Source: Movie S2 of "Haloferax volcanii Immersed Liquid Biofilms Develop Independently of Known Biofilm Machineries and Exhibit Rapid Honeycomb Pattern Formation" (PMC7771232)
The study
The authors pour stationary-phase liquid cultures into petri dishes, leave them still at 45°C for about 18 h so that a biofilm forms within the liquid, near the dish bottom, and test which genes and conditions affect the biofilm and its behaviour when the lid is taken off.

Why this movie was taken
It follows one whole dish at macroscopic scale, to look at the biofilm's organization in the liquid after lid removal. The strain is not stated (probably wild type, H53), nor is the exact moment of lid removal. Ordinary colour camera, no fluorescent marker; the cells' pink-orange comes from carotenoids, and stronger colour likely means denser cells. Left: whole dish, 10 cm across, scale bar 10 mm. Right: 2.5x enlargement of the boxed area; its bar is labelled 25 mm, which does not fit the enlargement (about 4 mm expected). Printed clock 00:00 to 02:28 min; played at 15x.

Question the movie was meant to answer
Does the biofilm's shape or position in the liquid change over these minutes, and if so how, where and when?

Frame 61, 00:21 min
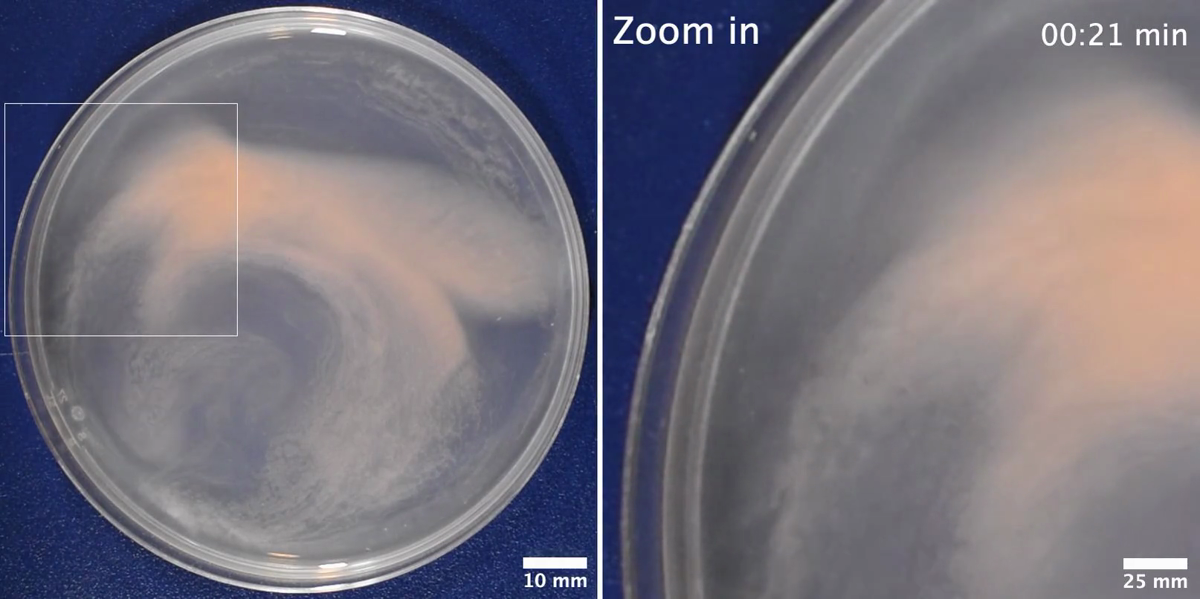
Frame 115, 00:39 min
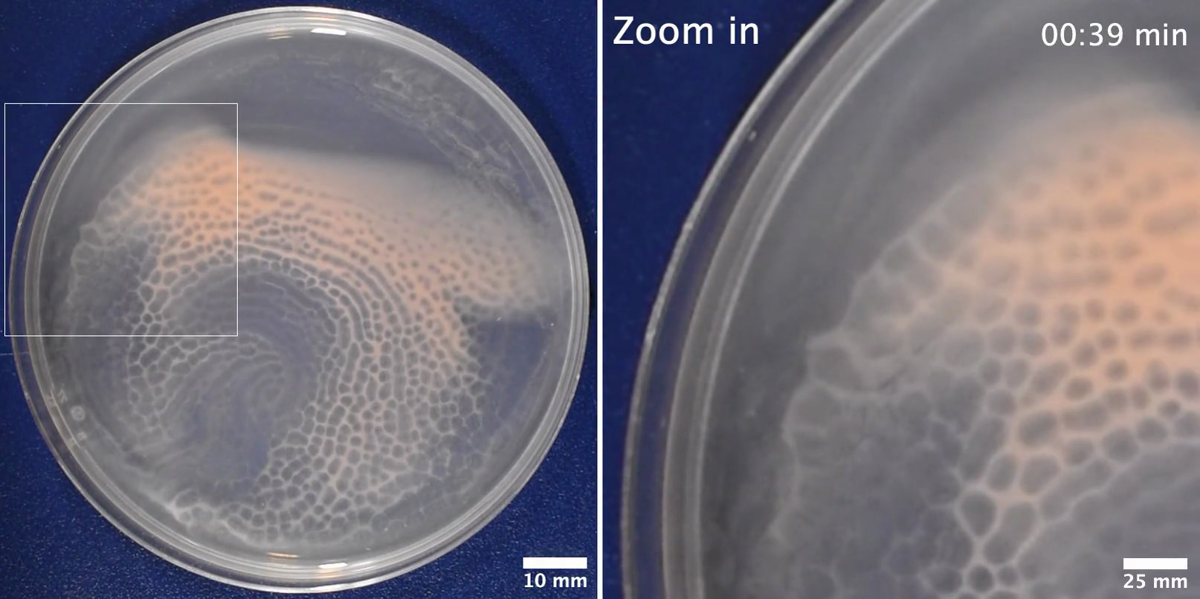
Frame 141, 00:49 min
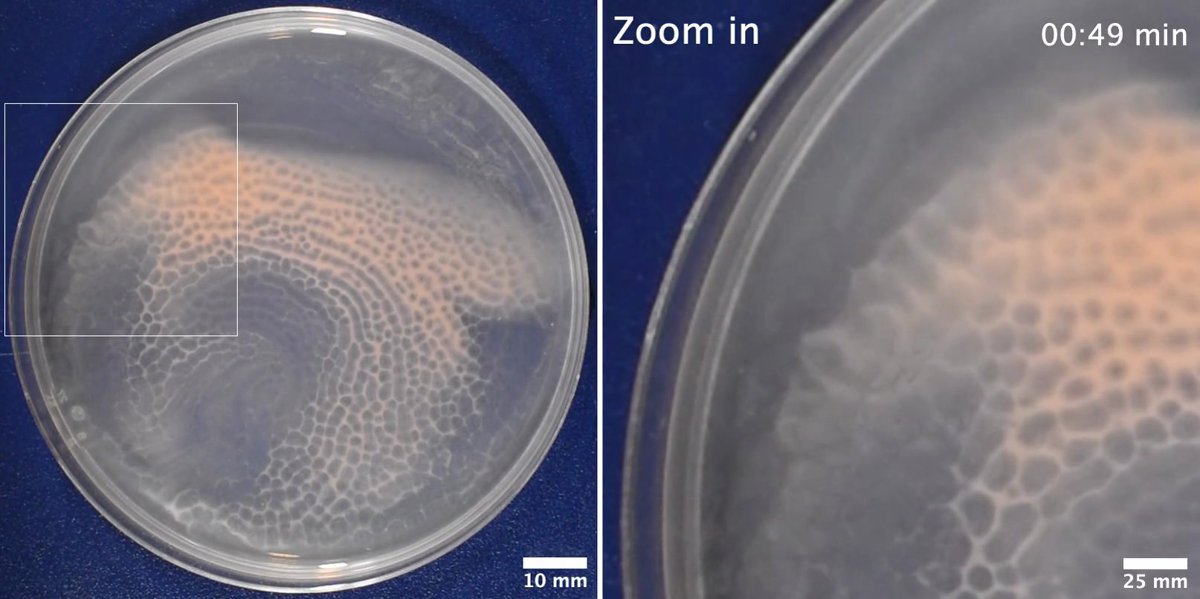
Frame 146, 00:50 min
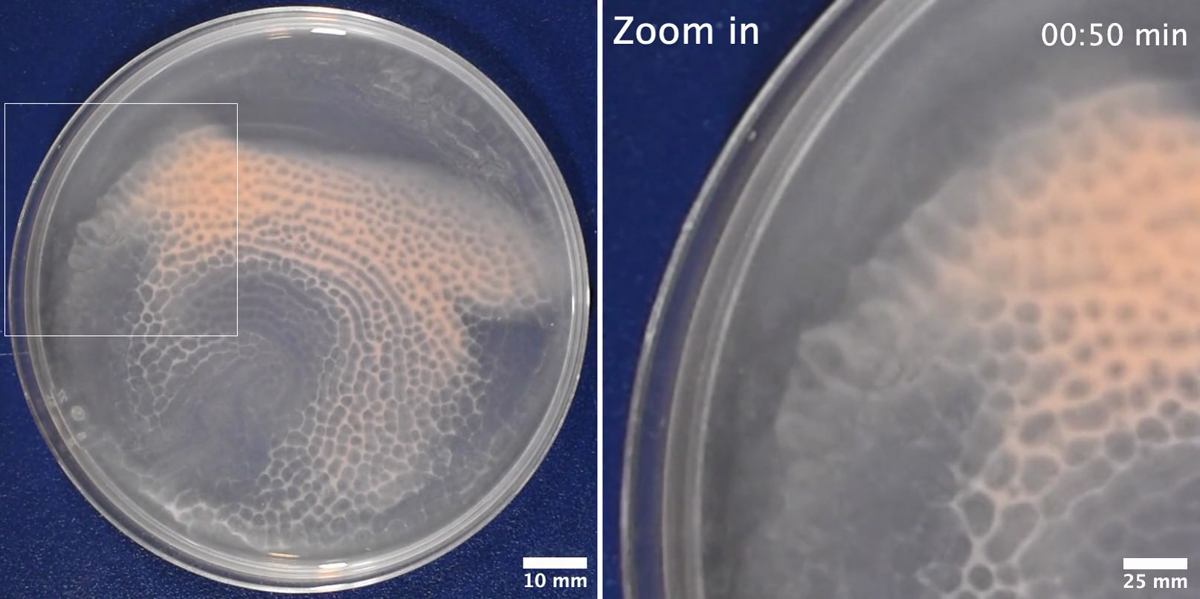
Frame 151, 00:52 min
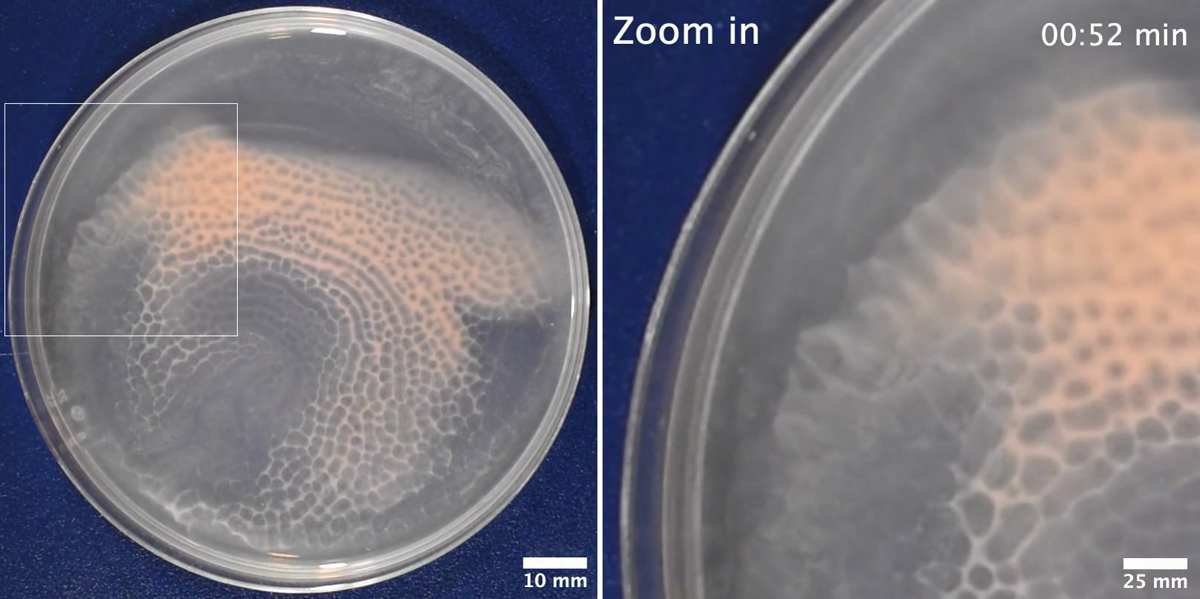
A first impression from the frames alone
After about 20 s of quiet, the immersed biofilm rapidly reorganizes into a dish-wide honeycomb. Seen: the layer is smooth at 00:21. Small cell-poor spots appear at about 00:24-00:25, are distinct by 00:29, and become 1-3 mm compartments separated by narrow pigmented walls over most of the layer by 00:39-00:50. The background does not predict a regular pattern. Growth, matrix synthesis and swimming (2-4 micrometres per second in other work) are too slow, so cells must be carried. The gaps come first and the walls are what remains between them, which suggests local plumes pushing cells aside. Inference: evaporative cooling after lid removal starts convection in the brine and the loose biofilm reveals and perhaps modifies it. The lag would be the time needed to build an unstable surface layer.

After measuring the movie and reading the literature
Lid removal turns salt-loving archaeal layer into honeycomb
About 24 seconds into the film, clear holes open in a smooth layer of archaeal cells lying in still salty liquid and within 20 seconds become a honeycomb; the source paper's title already reports this, and the untested but likeliest cause is small convection currents started by evaporation.

The cause of this pattern has not been tested: no film, here or in the paper, shows tracers, temperature, a depth series or killed cells. What follows separates the pattern, which is solid, from its mechanism, which is inferred.

When the lid comes off a dish of Haloferax volcanii, a smooth layer of cells lying low in the brine breaks into a honeycomb. The first reader saw this correctly. It happens in 2 of 2 filmed dishes. Here, texture declines for about 20 seconds, then rises in the lower sheet and thin flank at 24-25 s, the arcs at 26 s and the dense bank at 29 s, peaking at 35-43 s. About two thirds of the inner dish becomes patterned, against 0.1% for the same measure before onset. The dominant spacing is 2.1 mm here and 2.2 mm in Movie S1, and holes are somewhat more evenly spaced than filtered noise. No repeated frame, drift or exposure jump explains it.

Three details need softening. The opening seconds contain fading, drifting streaks. "Thin parts first" is a tendency, weaker in Movie S1. Isolated holes come first as shapes in 3 of 3 regions, but walls brighten while holes darken, and a clear wall-like stage by brightness skew appears in only 1 of 3.

What moves the cells? By the paper's own tests, all 15 mutants form the pattern with similar timing; light and oxygen are unnecessary; drying air triggers it and moist air does not; the lag grows from 20 to 92 seconds at room temperature; standing tubes do not show it. This fits convection: evaporation cools and concentrates the surface brine, which sinks in plumes and pushes the loose layer aside. My rough calculation reproduces the ratio of lags (4.3 against 4.6) but makes both lags too short, and at room temperature its boundary layer fills or exceeds the liquid, so it is weak support. Surface-tension flow is the main physical rival. The authors' speculation, matrix interactions or phase separation, is not excluded. Killed-cell controls in an earlier paper concern slower streaming and do not test the honeycomb.

The finding is not new. It is the title result of the source paper, with timings, mutants, humidity tests and a second species. What the paper does not name is convection; regular plume lattices are known in swimming bacteria. What remains is an untested reinterpretation, decidable with beads, a depth series and fixed cells.

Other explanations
1. Surface-tension (Marangoni) flow from the same evaporation: shares the humidity and temperature evidence. Against: contaminated water surfaces often damp it (established knowledge). Untested; about 12% as main driver. Thermal and salt-driven buoyancy cannot be separated either.
2. Matrix contraction or phase separation triggered by humidity, the paper's favoured speculation. For: a formed layer is the prerequisite, and killed cells were never shown to do this. Against: a layer near the bottom would have to respond to air above the liquid within about 20 s. About 10%.
3. Active cell behaviour. Against: 15 of 15 mutants, including non-motile ones, form it with similar timing. For: heat-treated and formaldehyde-fixed biofilms lacked 'social motility', but that is slower streaming over hours, not a honeycomb test. About 2%.
4. Mechanical jolt from lifting the lid. Against: airflow change alone triggers it in a lidless dish and the lag depends on temperature. About 1%.
5. Imaging artefact: excluded by controls and the second movie.

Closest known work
Nearest: PMC7771232 (opened), the source paper: same phenomenon and this very movie. Left as new after it: only the name of the mechanism, untested.
PMC4180959 (opened in part): H. volcanii static liquid biofilms with slow web-like streaming over hours after handling, absent in heat-treated and fixed samples. Same organism and layer; slower. PMC7771232 says faint honeycombs are visible in one of its movies; I did not check that.
PMC12806025 (opened in part): hexagonal plume lattice in swimming B. subtilis. Similar plume geometry; differs in needing swimming and closed chambers and taking about 1 h; it notes evaporation-induced flows may occur in open chambers.
PMC11831166 (not opened, abstract only): convection cells in evaporating liquid films, no cells.
From memory, not found by search, so only a lead: Dunstan et al. 2018, evaporation-driven convection in suspensions of non-motile bacteria.

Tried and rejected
Nearest-neighbour spacing of 1.65 mm as a firm number: it shifts with the filter (1.4-1.9 mm), so the power-spectrum wavelength is used instead. Optical flow as plume speed: contaminated by brightness changes around frames 54-66. First onset map was cut at x = 500; redone over the whole dish. Edge-to-centre spread: weak, rho = -0.26. Strict 'thin before dense' rule: weakened by Movie S1. 'Holes darken before walls brighten': not supported, they change together. Vertical motion cannot be measured from a top view.

